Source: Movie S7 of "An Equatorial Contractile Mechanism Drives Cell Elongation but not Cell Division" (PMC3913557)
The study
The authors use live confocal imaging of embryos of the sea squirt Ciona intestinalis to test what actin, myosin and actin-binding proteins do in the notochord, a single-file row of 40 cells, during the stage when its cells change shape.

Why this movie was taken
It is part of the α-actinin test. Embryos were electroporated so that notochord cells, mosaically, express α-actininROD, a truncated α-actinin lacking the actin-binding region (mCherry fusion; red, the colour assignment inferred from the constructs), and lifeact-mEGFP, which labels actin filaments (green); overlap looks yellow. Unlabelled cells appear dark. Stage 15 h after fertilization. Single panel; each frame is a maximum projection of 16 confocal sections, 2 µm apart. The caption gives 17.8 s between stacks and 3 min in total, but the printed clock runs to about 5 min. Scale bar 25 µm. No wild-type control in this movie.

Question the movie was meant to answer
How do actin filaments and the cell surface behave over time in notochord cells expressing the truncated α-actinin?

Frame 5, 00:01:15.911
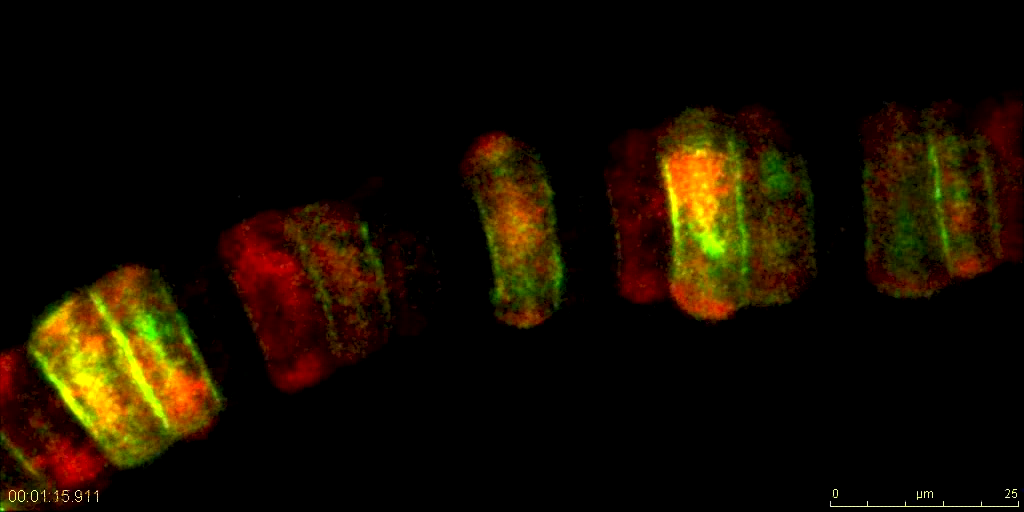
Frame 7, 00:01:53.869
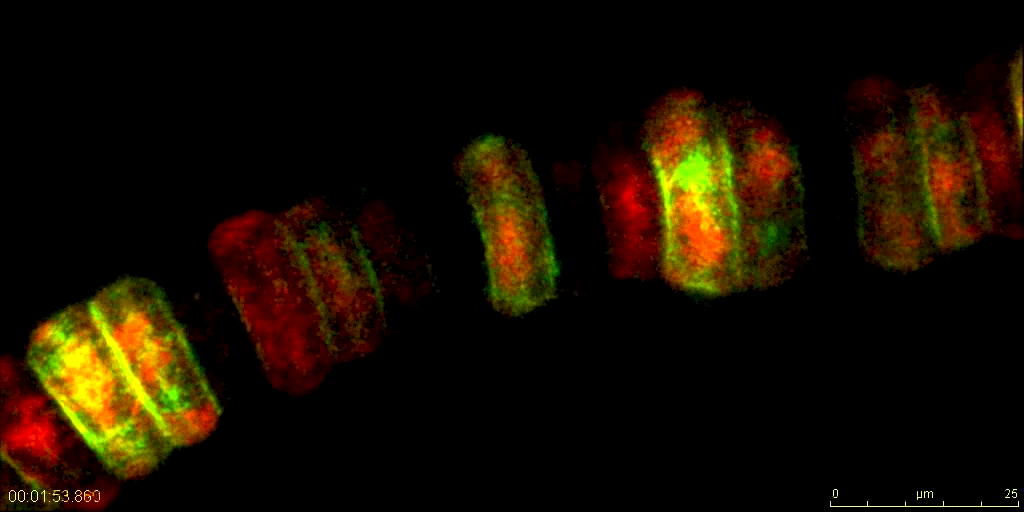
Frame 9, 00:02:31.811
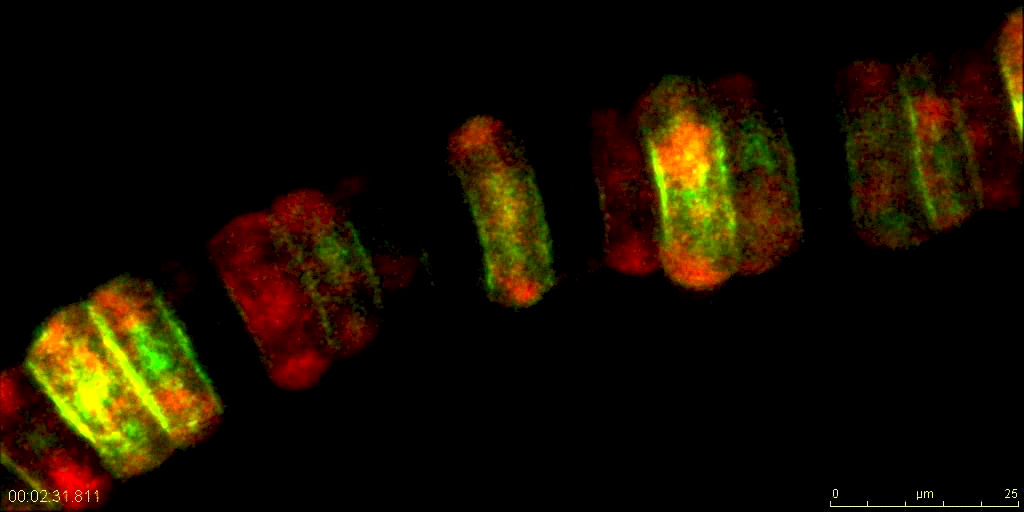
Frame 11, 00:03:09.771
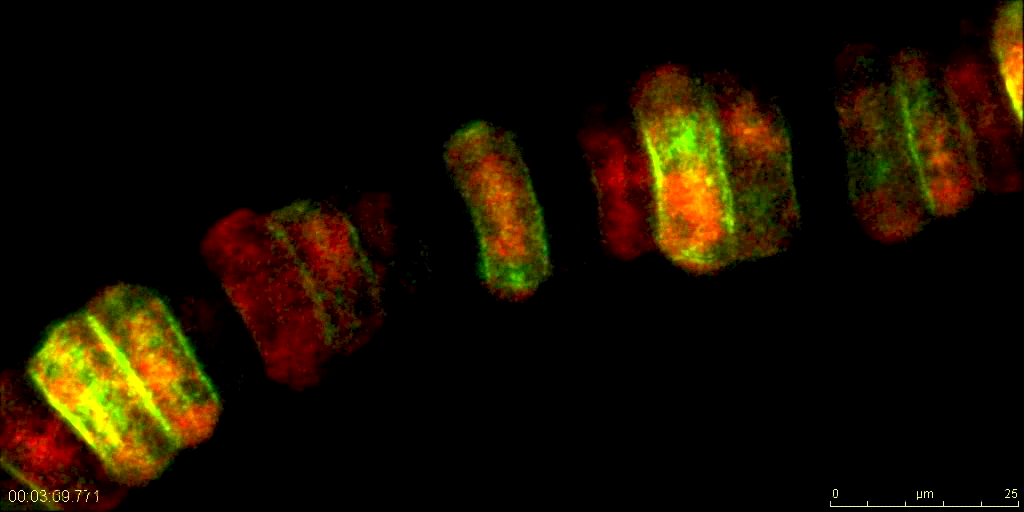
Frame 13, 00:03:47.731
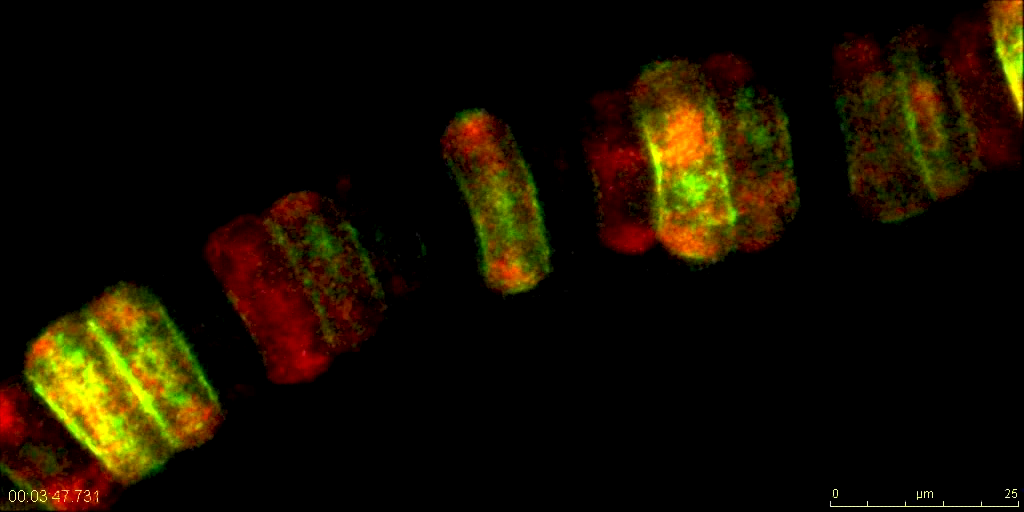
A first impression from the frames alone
The seesaw may be an actin and bleb wave circling the cell in one direction. Seen: rod-rich cytoplasm often advances in one order, from upper cap to upper half, lower half and lower cap. At 1:54 it fills the upper cap and lower half; by 2:13 the lower mass has moved into the lower cap; at 2:32 it sits in the upper half and lower cap; at 3:10 it is back in the upper cap and lower half. Lifeact follows: upper patch, lower patch, then lower-cap rim (1:16 to 1:54, 2:13 to 2:51). Rod and lifeact alternate at four sites along the visible half of the circumference. Inference: this looks less like two halves taking turns than a travelling pattern, perhaps with about three lobes. Established: some dissociated embryonic cells show blebs that circulate around the surface (circus movements). Such motion in place within a notochord would be unusual, and would replace the notes' main model of pressure moving between two ends. Caution: at about 19 s per stack, a pattern of about 26 s moving the other way could look the same.

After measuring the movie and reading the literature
Altered notochord cells pulse about every 70 seconds
In six of eight measured sea squirt notochord cells carrying a shortened form of the actin-linking protein alpha-actinin, the cell contents shift back and forth about every 70 seconds, but the movie does not show that the pattern travels around the cell in one direction.

The central claim, a wave circling the cell one way, did not pass. Against a standing-pattern null it is significant in none of eight cells, and directions differ between cells. The tests that would settle it, cross-sections down the tail at 1-2 s per frame and a 15 h control, cannot be made from this movie.

What is seen is a rhythm. At 15 h the Ciona notochord is a row of coin-like cells. In six of eight measured cells expressing the truncated alpha-actinin, red signal rises and falls about every 65-79 s. It survives with and without correcting for frame brightness; drift, bleaching and repeated frames do not explain it. In the brightest cell upper and lower halves exchange (r=-0.90, p<0.004), as they do in its right neighbour, so two of eight cells. The proposed four alternating sites appear only in the bright cell, and the cap relations fall short (p=0.10 and 0.16). My earlier, stronger figures were partly produced by normalisation.

Lifeact trails red by about one frame in the isolated and bright cells, but not in the other two well-labelled cells. With 17 frames this is suggestive only.

I favour repeated bulging and contraction in place, between two or more zones. Normal blebs also fill first and gain actin later (Fig 3B), yet retract over 182 s and are less frequent. Mechanism and cause are untested. The three 17 h wild-type cells without a rhythm say little: the same actin-only test gives it in only three of eight rod cells, one of them hardly labelled.

Rotation is not excluded either. The stack spans the cell, and simulation shows that a rotating wave looks standing if the far side shines through. One cell in Movie S8 shows a single mass moving clockwise over about half a turn; that is one passage in a bleaching movie. I give sustained rotation 15%.

The authors describe more blebs and 'disorganized' actin; Fig 6 has no time course. Figs S5 and S9 could not be opened, and S5 plots bleb movement, including at 15 h. Ciona notochord cortex oscillates under blebbistatin, and blebbing is treated as cyclical elsewhere. What is left as new is modest: a regular period in cells called disorganized, a new case of a known kind.

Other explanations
(a) Sustained one-way wave, about 15%. For: bright-cell index +0.36 to +0.44 in all but the first 9-frame window; one S8 passage; projection can hide rotation. Against: 0 of 8 cells significant against the standing null; mixed signs; one dominant mode; four-site alternation only in 1 cell.
(b) Simple two-half seesaw, about 35%, within the in-place account. For: the halves' antiphase is the only site relation significant in the bright cell. Against: nodes near both caps, caps antiphase in trend (p=0.10, 0.16).
(c) Multi-site in-place exchange, about 40%, as (b) plus the cap nodes; not separated from (b) statistically.
(d) Aliased faster pattern (about 26 s, reversed), about 5%; not excluded at 19 s sampling; slower normal bleb kinetics speak against it.
(e) Unordered blebbing or imaging artefact, about 5-10%. Against: periodic in 6 of 8 cells with and without frame normalisation.
(f) Imaging stress or ordinary behaviour at 15 h rather than an effect of the rod: a rival on cause, not excluded.

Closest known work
Nearest opened: PMC3913557 (source; passages, Figs 3 and 6): same movie, more blebs and disorganised actin. Left as new: the ~70 s rhythm in 6 of 8 rod cells. PMC4612727 (opened passages; Ciona notochord): 'complex oscillations of the cortex' under long blebbistatin, and cites Holtfreter's travelling constrictions in isolated amphibian cells; differs in drug and in concerning ring position. PMC4632591 (opened passages): blebbing as a cyclical, pressure-coupled process; theory. PMC3989058 (opened passages): cites Paluch 2005, cortical breakage triggering shape oscillations. PMC4759631 (abstract only): basal myosin oscillations in fly follicle cells. PMC1305479 and PMC2242777 would not open. Circus movements of dissociated embryonic cells are established knowledge; checks found no open paper on them in a notochord.

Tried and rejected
Site antiphase after per-frame normalisation: rejected as partly built in; redone without. The lenient time-shuffle p for direction (0.044): replaced by the standing-mode null. pairL's index +0.59: p=0.054, peak near 100 s, weak modulation. Claim that wild type lacks the rhythm: withdrawn, because the green-only test is insensitive. Claim of four sites in many cells: withdrawn; leftnbr and rightnbr even have positive adjacent-site correlations (+0.61, +0.78; +0.26, +0.61), and pairR none clear. Actin lag as a general rule: withdrawn. Neighbour coupling: only bright/rightnbr hints at it. Whole-field registration under-tracked drift. S8 angles after frame 8: red has faded from 44 to about 1-3. S8's binned angle is coarse; the motion claim rests mainly on the frames in a check.

